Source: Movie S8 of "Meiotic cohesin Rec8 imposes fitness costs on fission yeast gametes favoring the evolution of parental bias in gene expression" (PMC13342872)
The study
The authors use fission yeast (Schizosaccharomyces pombe), whose two gamete types, P (h+) and M (h-), look alike, to ask what each parent contributes to the zygote, focusing on meiotic cohesin subunits such as Rec8 and Rec11.

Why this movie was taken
To follow one chromosomal locus, rec6, about 4 kb from the centromere of chromosome II, in living cells during sexual reproduction. Five columns show different crosses, left to right: both parents wild type; both rec8Δ; h- (M) rec8Δ with h+ (P) rec8+; h- (M) rec8+ with h+ (P) rec8Δ; both rec11Δ. Rows: brightfield (gray); ParB-eGFP marking the rec6 locus carried by the P-gamete (green); ParB-mCherry-NLS, which has a nuclear localization signal, marking the rec6 locus carried by the M-gamete (magenta). Dashed yellow lines outline cells of interest; arrowheads point to green dots at the tagged locus. The printed clock (hr:min, from the start of the timelapse) runs from 00:00 to 19:50. Scale bars 2 µm.

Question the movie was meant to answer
How do the tagged rec6 loci behave over time in each cross, and does this differ between genotypes?

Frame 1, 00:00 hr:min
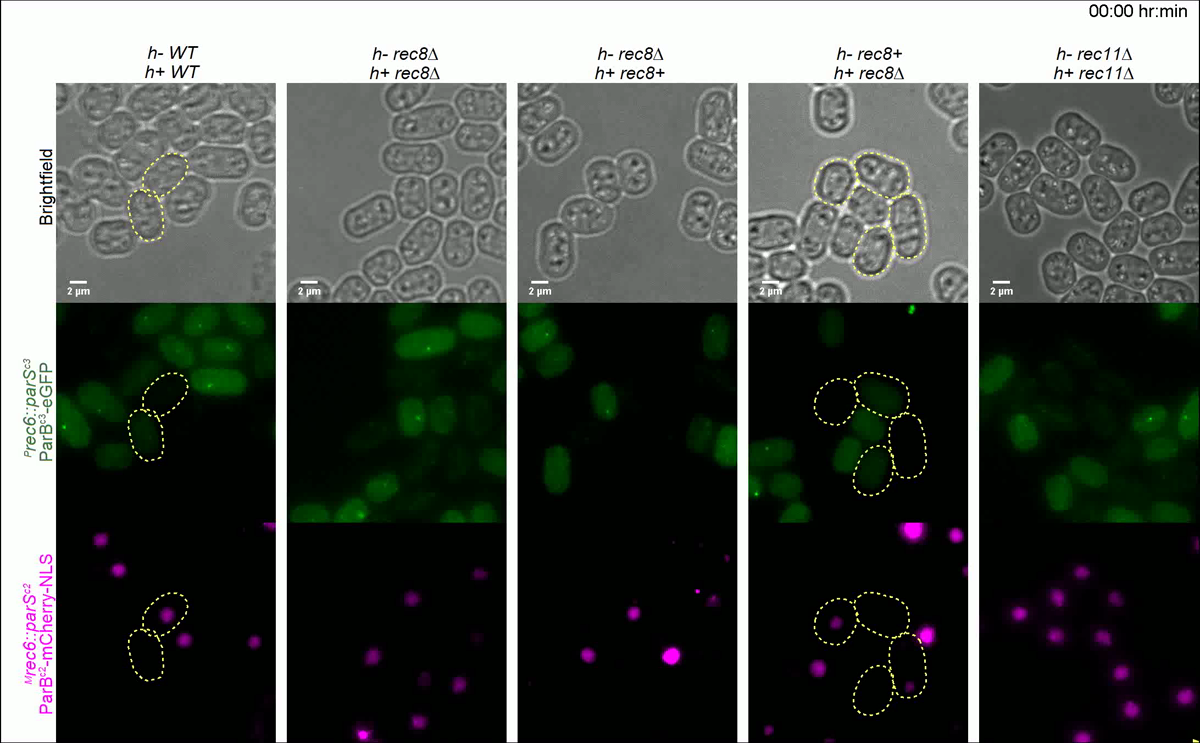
These fission yeast are still haploid gametes, and mating has not visibly begun. Each cell carries only one parental marker: P cells hold ParB-eGFP throughout the cell, sometimes with a dot where it has gathered on parS at rec6, while M cells hold ParB-mCherry concentrated in the nucleus by its NLS, which probably hides any locus dot. No outlined cell holds both, so cytoplasms have not mixed. In the wild-type and h- rec8+ × h+ rec8Δ crosses, the outlined P and M cells already lie side by side as prospective partners; one M cell in the latter has bands across its middle, possibly a septum from a last mitosis.

From other work, starved P and M cells exchange pheromones, fuse and join their nuclei. The zygote nucleus then sweeps back and forth as homologs pair and recombine, before two meiotic divisions make four spores. Rec8 cohesin holds sister chromatids together and, at centromeres, helps sisters travel to the same pole in meiosis I; Rec11 partners Rec8 mainly along the arms. Being so near the centromere, rec6 should report centromere behaviour. The two reciprocal rec8Δ crosses ask whether it matters which parent supplies Rec8, with rec11Δ testing the arm complex.

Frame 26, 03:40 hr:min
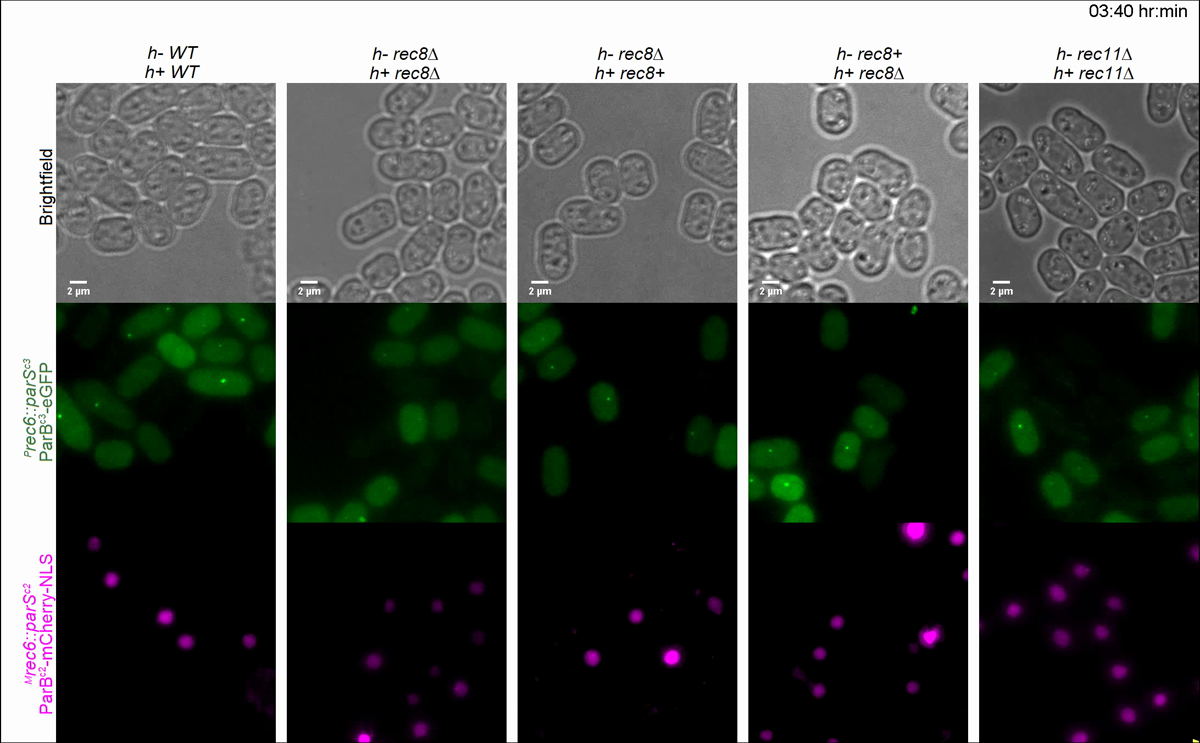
Some cells are still finishing mitotic divisions before mating. In the h- rec8+ × h+ rec8Δ cross, an M cell outside the original outlines splits its single mCherry-marked nucleus into two by 01:10, and the outlined M cell with bands across its middle has become two rounder cells, supporting the septum suggested earlier. In the double rec8Δ cross, a long P cell becomes two by 03:00 and M cells carry two nuclei by 03:30. In other work, nitrogen-starved fission yeast divide without fully regrowing and arrest in G1, the state in which they mate.

The outlined P cells beside the new M cells have become bent or tapered, probably starting mating projections in response to pheromone. Several P cells now hold more ParB-eGFP, some with a clearer rec6 dot, probably as the reporter accumulates.

One unoutlined wild-type pair has already fused. From 03:10 faint ParB-eGFP surrounds an M nucleus that is still round and compact, so the cytoplasms have mixed before the nuclei join. All outlined partners still keep their markers apart, and their rec6 dots report only haploid P chromosomes.

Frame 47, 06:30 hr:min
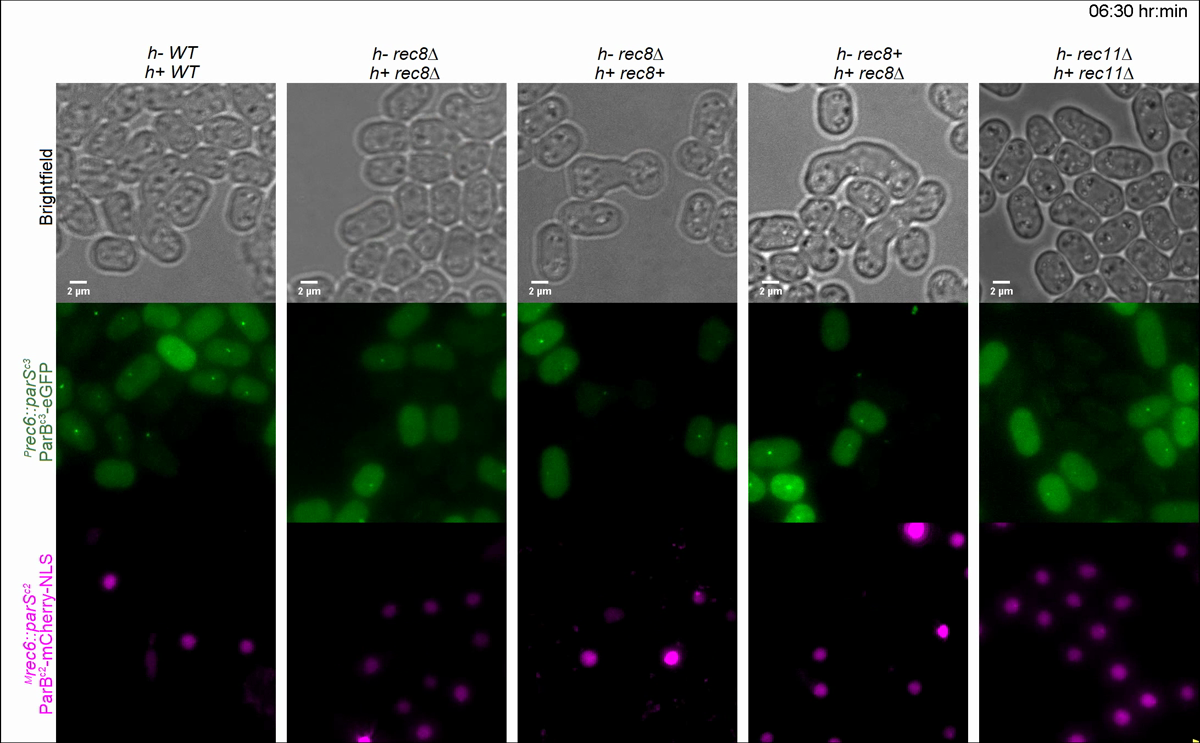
Gametes have now fused in four crosses; only double rec11Δ shows no fusion, and the outlined double rec8Δ partners are still separate. The earliest wild-type zygote stretches its nucleus by 04:20 around one eGFP dot. In h- rec8+ × h+ rec8Δ, a P cell's already faint ParB-eGFP dims further as its M partner's nucleus becomes a faint, stretched patch by 04:50, leaving one long, curved zygote; a neighbouring pair joins by 06:20. The outlined wild-type and h- rec8Δ × h+ rec8+ pairs follow, and a double rec8Δ pair at the field edge has also fused.

In h- rec8Δ × h+ rec8+, eGFP enters the M cell at 05:40 and the M nucleus stretches into the neck at 06:10, so nuclear joining probably trails cytoplasmic fusion by about half an hour. Each reporter dims as it spreads into the partner's cytoplasm or merged nucleus, unmasking the loci: the curved zygote shows an eGFP dot with a faint mCherry patch nearby, perhaps the other parental rec6 or the diluted nucleus; this does not prove pairing.

Two rec11Δ M cells instead completed mitosis, each yielding two nuclei.

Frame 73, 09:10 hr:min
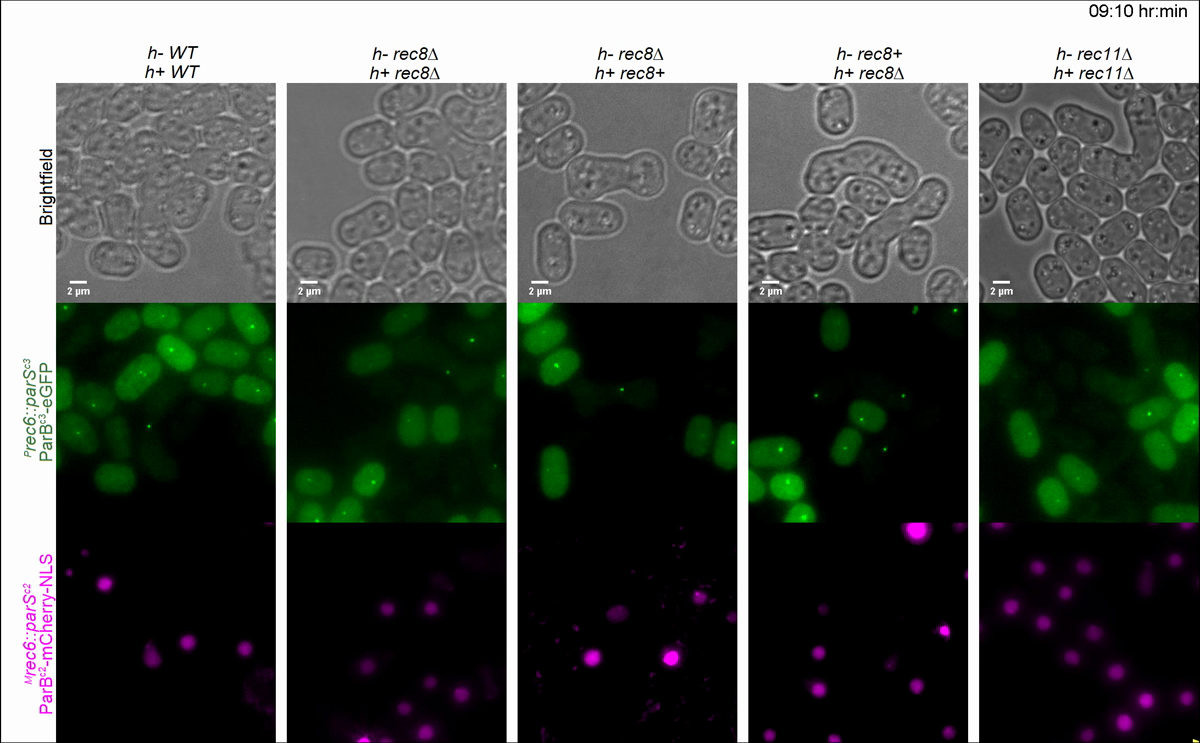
In the curved h- rec8+ × h+ rec8Δ zygote, the P-derived rec6 sisters separate at meiosis I and go to opposite poles. Their ParB-eGFP signal appears as two adjacent dots at 08:00, looks single again at 08:10 beside one undivided nucleus, and lies near both ends of the zygote from 08:50. Faint rounded mCherry signal now accompanies a P locus at each end, so this is the first division and it is equational for this chromosome. Rec8 supplied by M did not keep these P sister centromeres together. In other work, rec8Δ cells also segregate sisters equationally in meiosis I because residual mitotic Rad21 cohesin holds the centromeres [PMC10917647]. A neighbouring zygote still has one dot.

The first outlined double rec8Δ pair fused at about 07:00, and its P sisters show two close dots at 09:00 while the nucleus is still stretched, consistent with weakened cohesion in prophase. The outlined wild-type and h- rec8Δ × h+ rec8+ zygotes keep one dot, while the wild-type nucleus has become more compact, perhaps leaving horsetail movement. In rec11Δ, one pair has fused: its P cytoplasm dims and the M nucleus becomes faint and stretched.

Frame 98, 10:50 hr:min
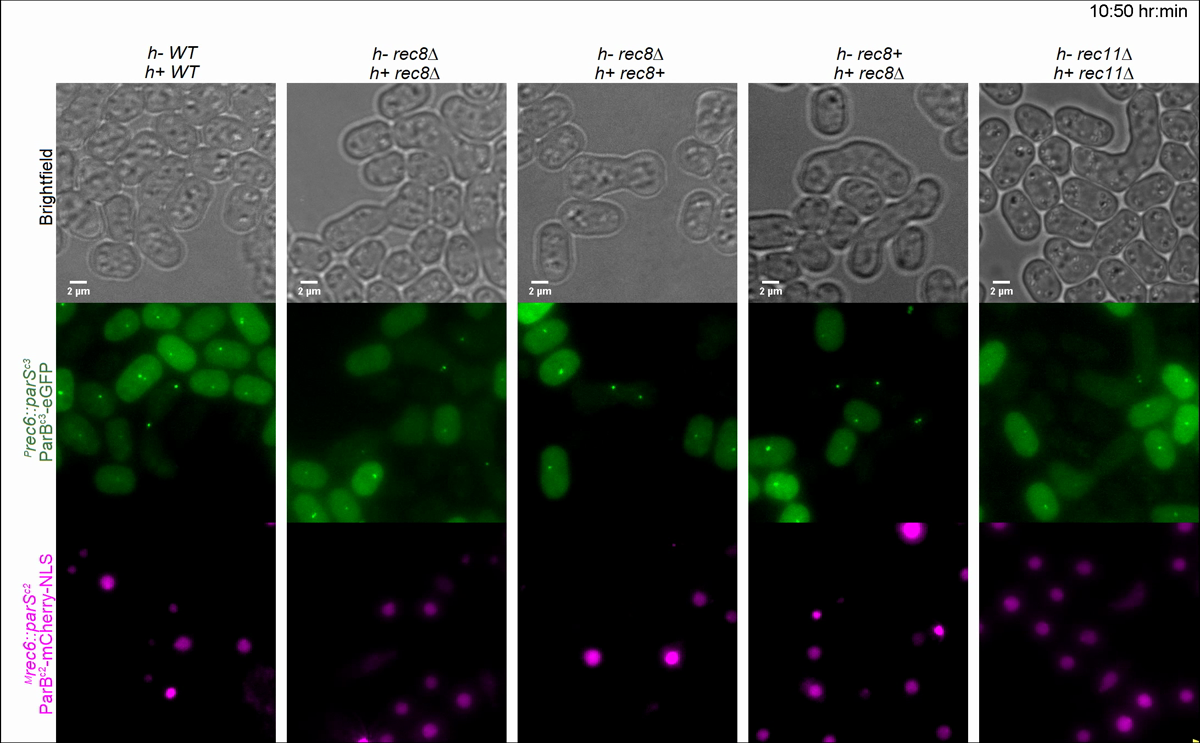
Wild-type chromosomes now show the reductional pattern. The nucleus divides at 09:40 with all P-derived rec6 signal in one daughter; the sisters resolve as two dots inside that daughter at 09:50, after meiosis I. At 10:30 nuclear mCherry almost vanishes and the sisters part within that half; at 10:40 four mCherry spots return with the P loci in two neighbours. In other work the nuclear barrier leaks briefly in anaphase II [PMC4735346], so this loss marks meiosis II, 50 minutes after meiosis I.

The h- rec8Δ × h+ rec8+ zygote behaves the same way. A brief doublet at 09:30 closes, the nucleus divides at 10:10 with one P dot in a single daughter, and the sisters part only when mCherry disperses at 10:50.

In h- rec8+ × h+ rec8Δ, the curved zygote's two P loci shift inward together at 09:40 as mCherry regathers into compact spots, probably meiosis II carrying one sister in each half to its inner pole. Its neighbour instead divides at 10:20 with both P sisters in one daughter, where they form a doublet by 10:40.

A rec11Δ doublet at 10:30 lies in a still-stretched nucleus. Another pair has fused in each double mutant.

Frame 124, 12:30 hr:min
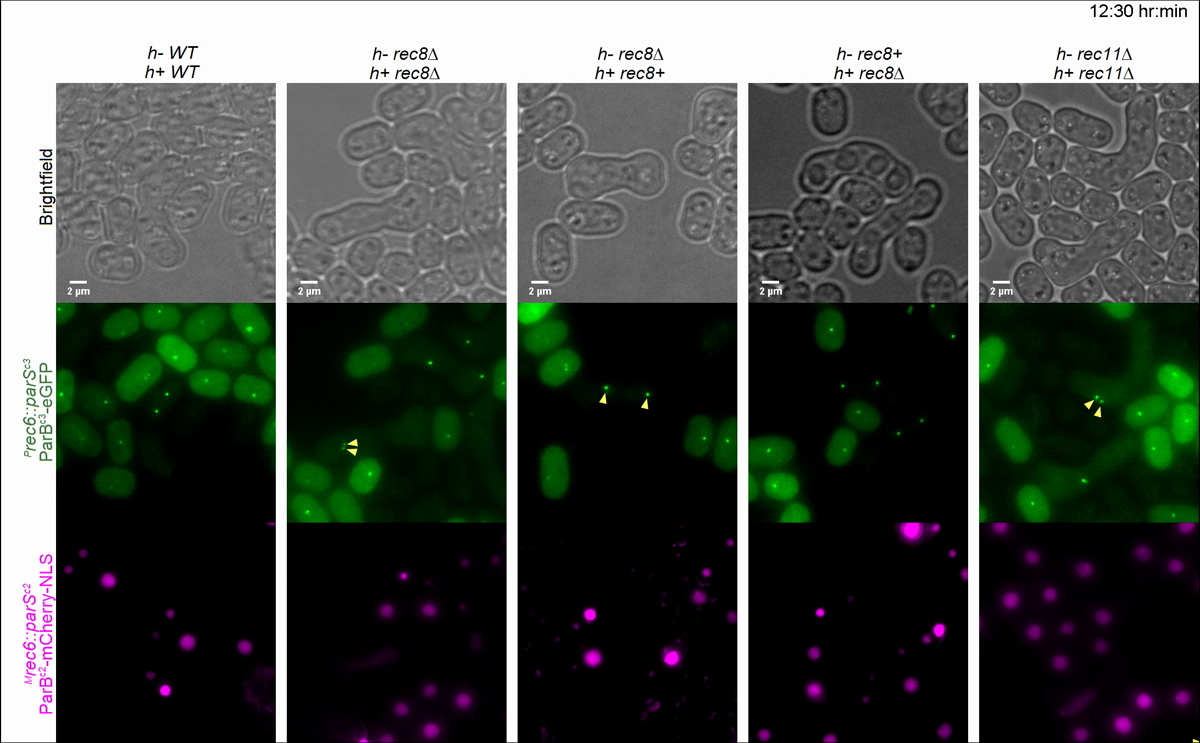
Double rec8Δ zygotes now segregate P sisters equationally. In the first outlined zygote the nucleus divides at 11:20 with one P-derived rec6 locus beside each daughter; mCherry disperses through the cell at 12:20 and compact spots return at 12:30 with the P loci still in opposite halves, so the sisters parted in meiosis I. In a second, a doublet appears at 12:30 while the nucleus is still stretched, suggesting sisters resolve before division.

Double rec11Δ does the opposite. The roaming dot rides a stretched nucleus that rounds up by 11:40 and divides at 12:20; the two dots at 12:30 both lie in one daughter, so the sisters travelled together in meiosis I.

In h- rec8+ × h+ rec8Δ, the neighbouring zygote's P sisters part within one arm at 11:10 as its mCherry fades, completing a reductional pattern, while the curved zygote is forming spores with its P loci in opposite halves. Outcomes within this cross therefore vary.

The wild-type zygote keeps four mCherry spots with P loci in two neighbours. In h- rec8Δ × h+ rec8+, the P loci lie on either side of the neck as meiosis II products, beside one compact mCherry spot.

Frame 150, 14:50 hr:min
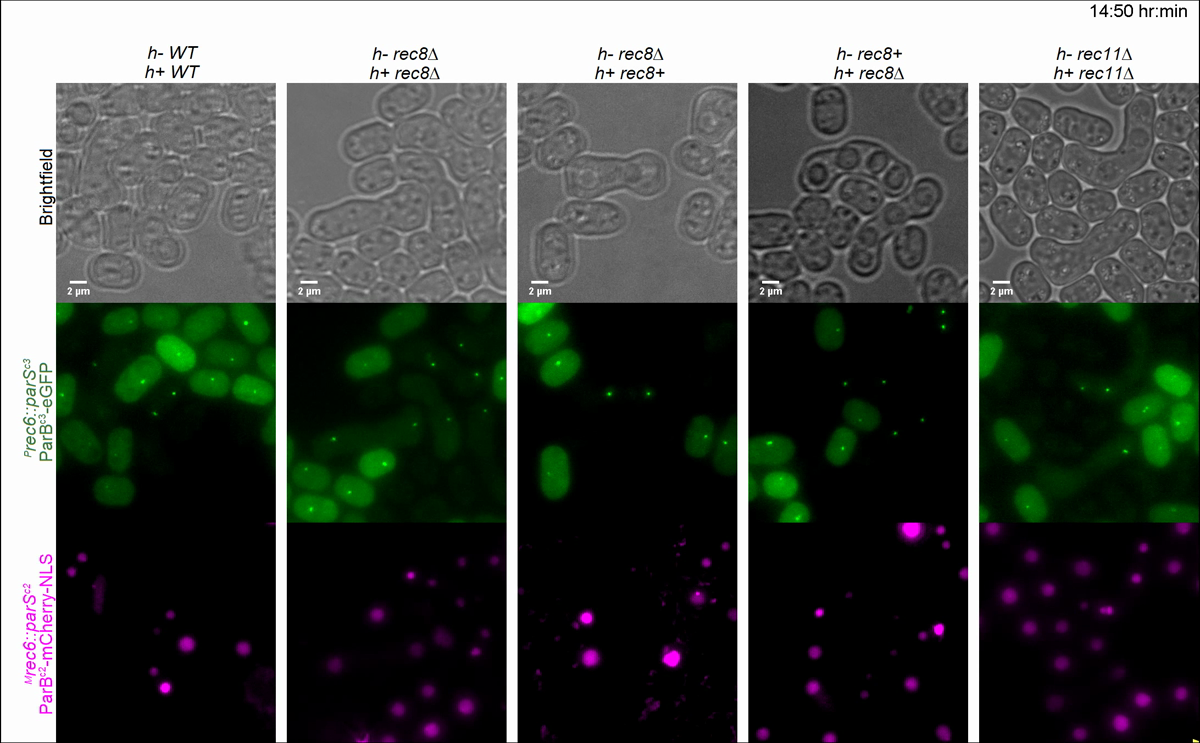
Losing Rec8 and losing Rec11 have different effects on P-derived rec6 sisters. In the first double rec11Δ zygote, both sisters stay in one of the two meiosis I nuclei until mCherry floods the cell at 13:00; by 13:10 four compact spots have formed and the sisters lie apart within the same half, so they part in meiosis II. The second rec11Δ zygote splits its dot only briefly at 13:00 in a stretched nucleus, rounds up, then divides at 14:50 with the P dot in one daughter. This agrees with other work, in which sister centromeres stay connected until meiosis II without Rec11 [PMC4439085].

In double rec8Δ, the second outlined zygote's nucleus divides at 14:30 and one P sister accompanies each daughter, an equational meiosis I. An unoutlined zygote near the field edge, after dispersing its mCherry at about 13:30, has only one P locus in its visible half.

Spores are maturing in h- rec8+ × h+ rec8Δ: the curved zygote's P loci sit in its two middle spores, one per half. Rounded spores also appear in h- rec8Δ × h+ rec8+. Later pairs are fusing in wild type and double rec8Δ.

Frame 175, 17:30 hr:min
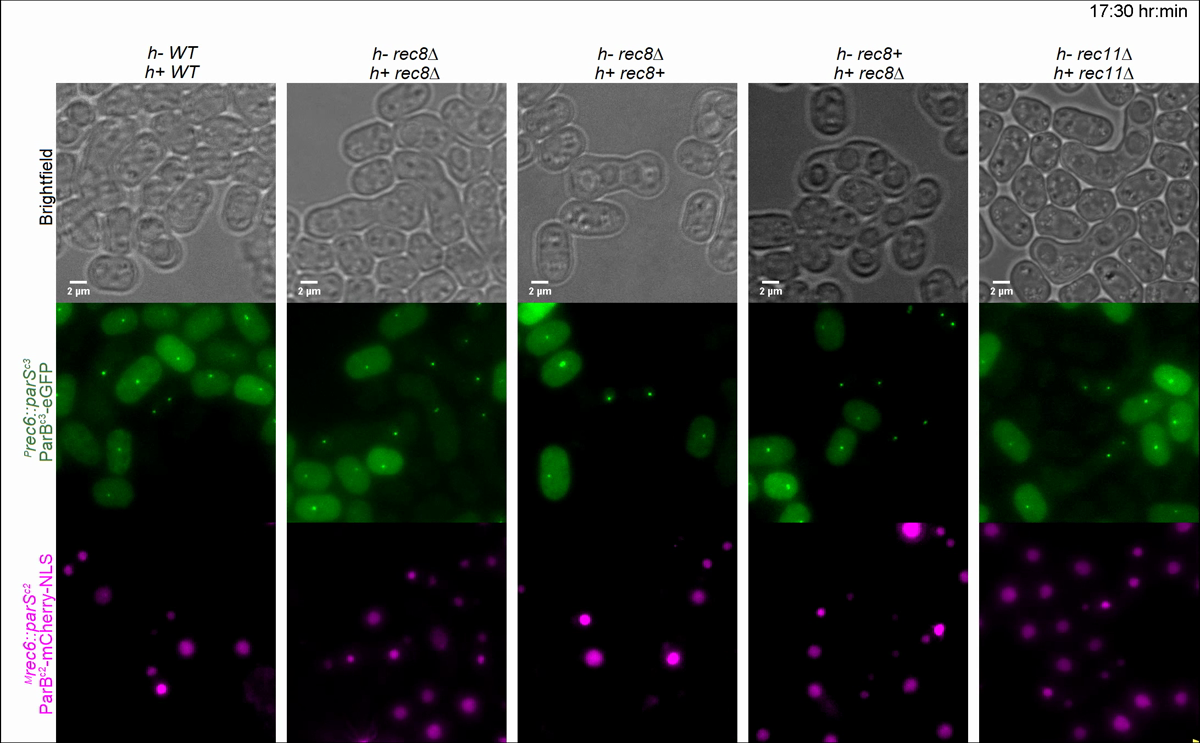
The second double rec8Δ zygote completes meiosis II with its P-derived rec6 sisters already apart. Its two rounded nuclei persist until 15:20, mCherry spreads along the whole zygote at 15:30 and 15:40, and smaller spots gather from 15:50, as expected from the brief loss of the nuclear barrier known in anaphase II [PMC4735346]. The sisters had separated before this second round and stay in opposite halves, so they parted in meiosis I.

In rec11Δ, the second zygote again follows the reductional pattern. Its P sisters resolve at 15:00 inside one daughter nucleus and part at 15:40 as mCherry regathers into small spots, both remaining in one half while spore-like bodies round up. Sisters travelled together in meiosis I and parted in meiosis II, as in the first rec11Δ zygote. This locus alone cannot show whether the homologs parted correctly.

The late wild-type nucleus keeps changing shape, then rounds up by 17:30, probably leaving horsetail movement. Both reciprocal crosses keep their earlier locus arrangements.

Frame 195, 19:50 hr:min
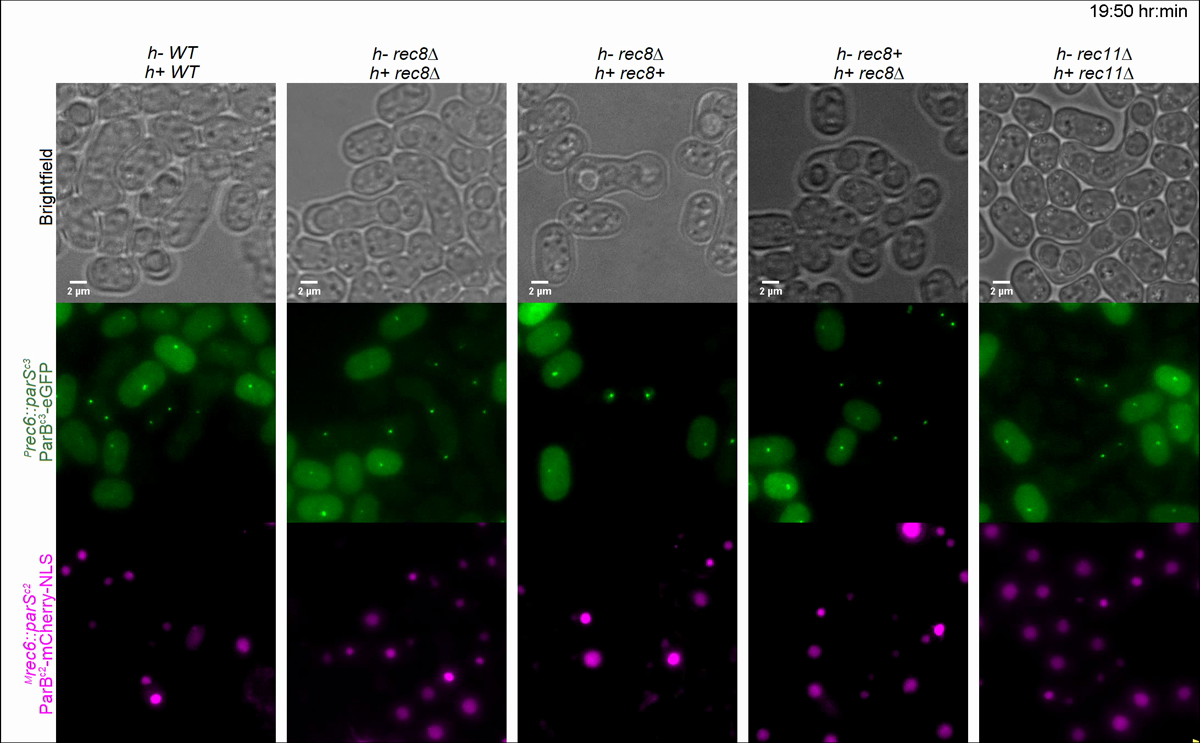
A second wild-type zygote now completes both divisions, with its P-derived rec6 sisters again travelling together in meiosis I. Sisters resolve into a close doublet at 18:10 as the nucleus divides, yet both remain toward one end, beside one of two mCherry nuclei at 18:40. The M reporter nearly disappears at 19:10, consistent with nuclear leakage in meiosis II. Compact spots return by 19:30, when the sisters have parted within that half.

A third double rec8Δ zygote does the reverse. Its doublet, visible at 18:00 around an undivided nucleus, opens across the zygote by 18:40 as two nuclei form. The sisters are thus already in opposite halves before mCherry disperses along the cell at 19:30, strengthening the equational reading. By 19:50 mCherry has regathered brightly near one P locus, perhaps unevenly.

Another wild-type pair has probably fused, stretching its M nucleus. Spore boundaries sharpen in h- rec8Δ × h+ rec8+ and rec11Δ; h- rec8+ × h+ rec8Δ is essentially unchanged.

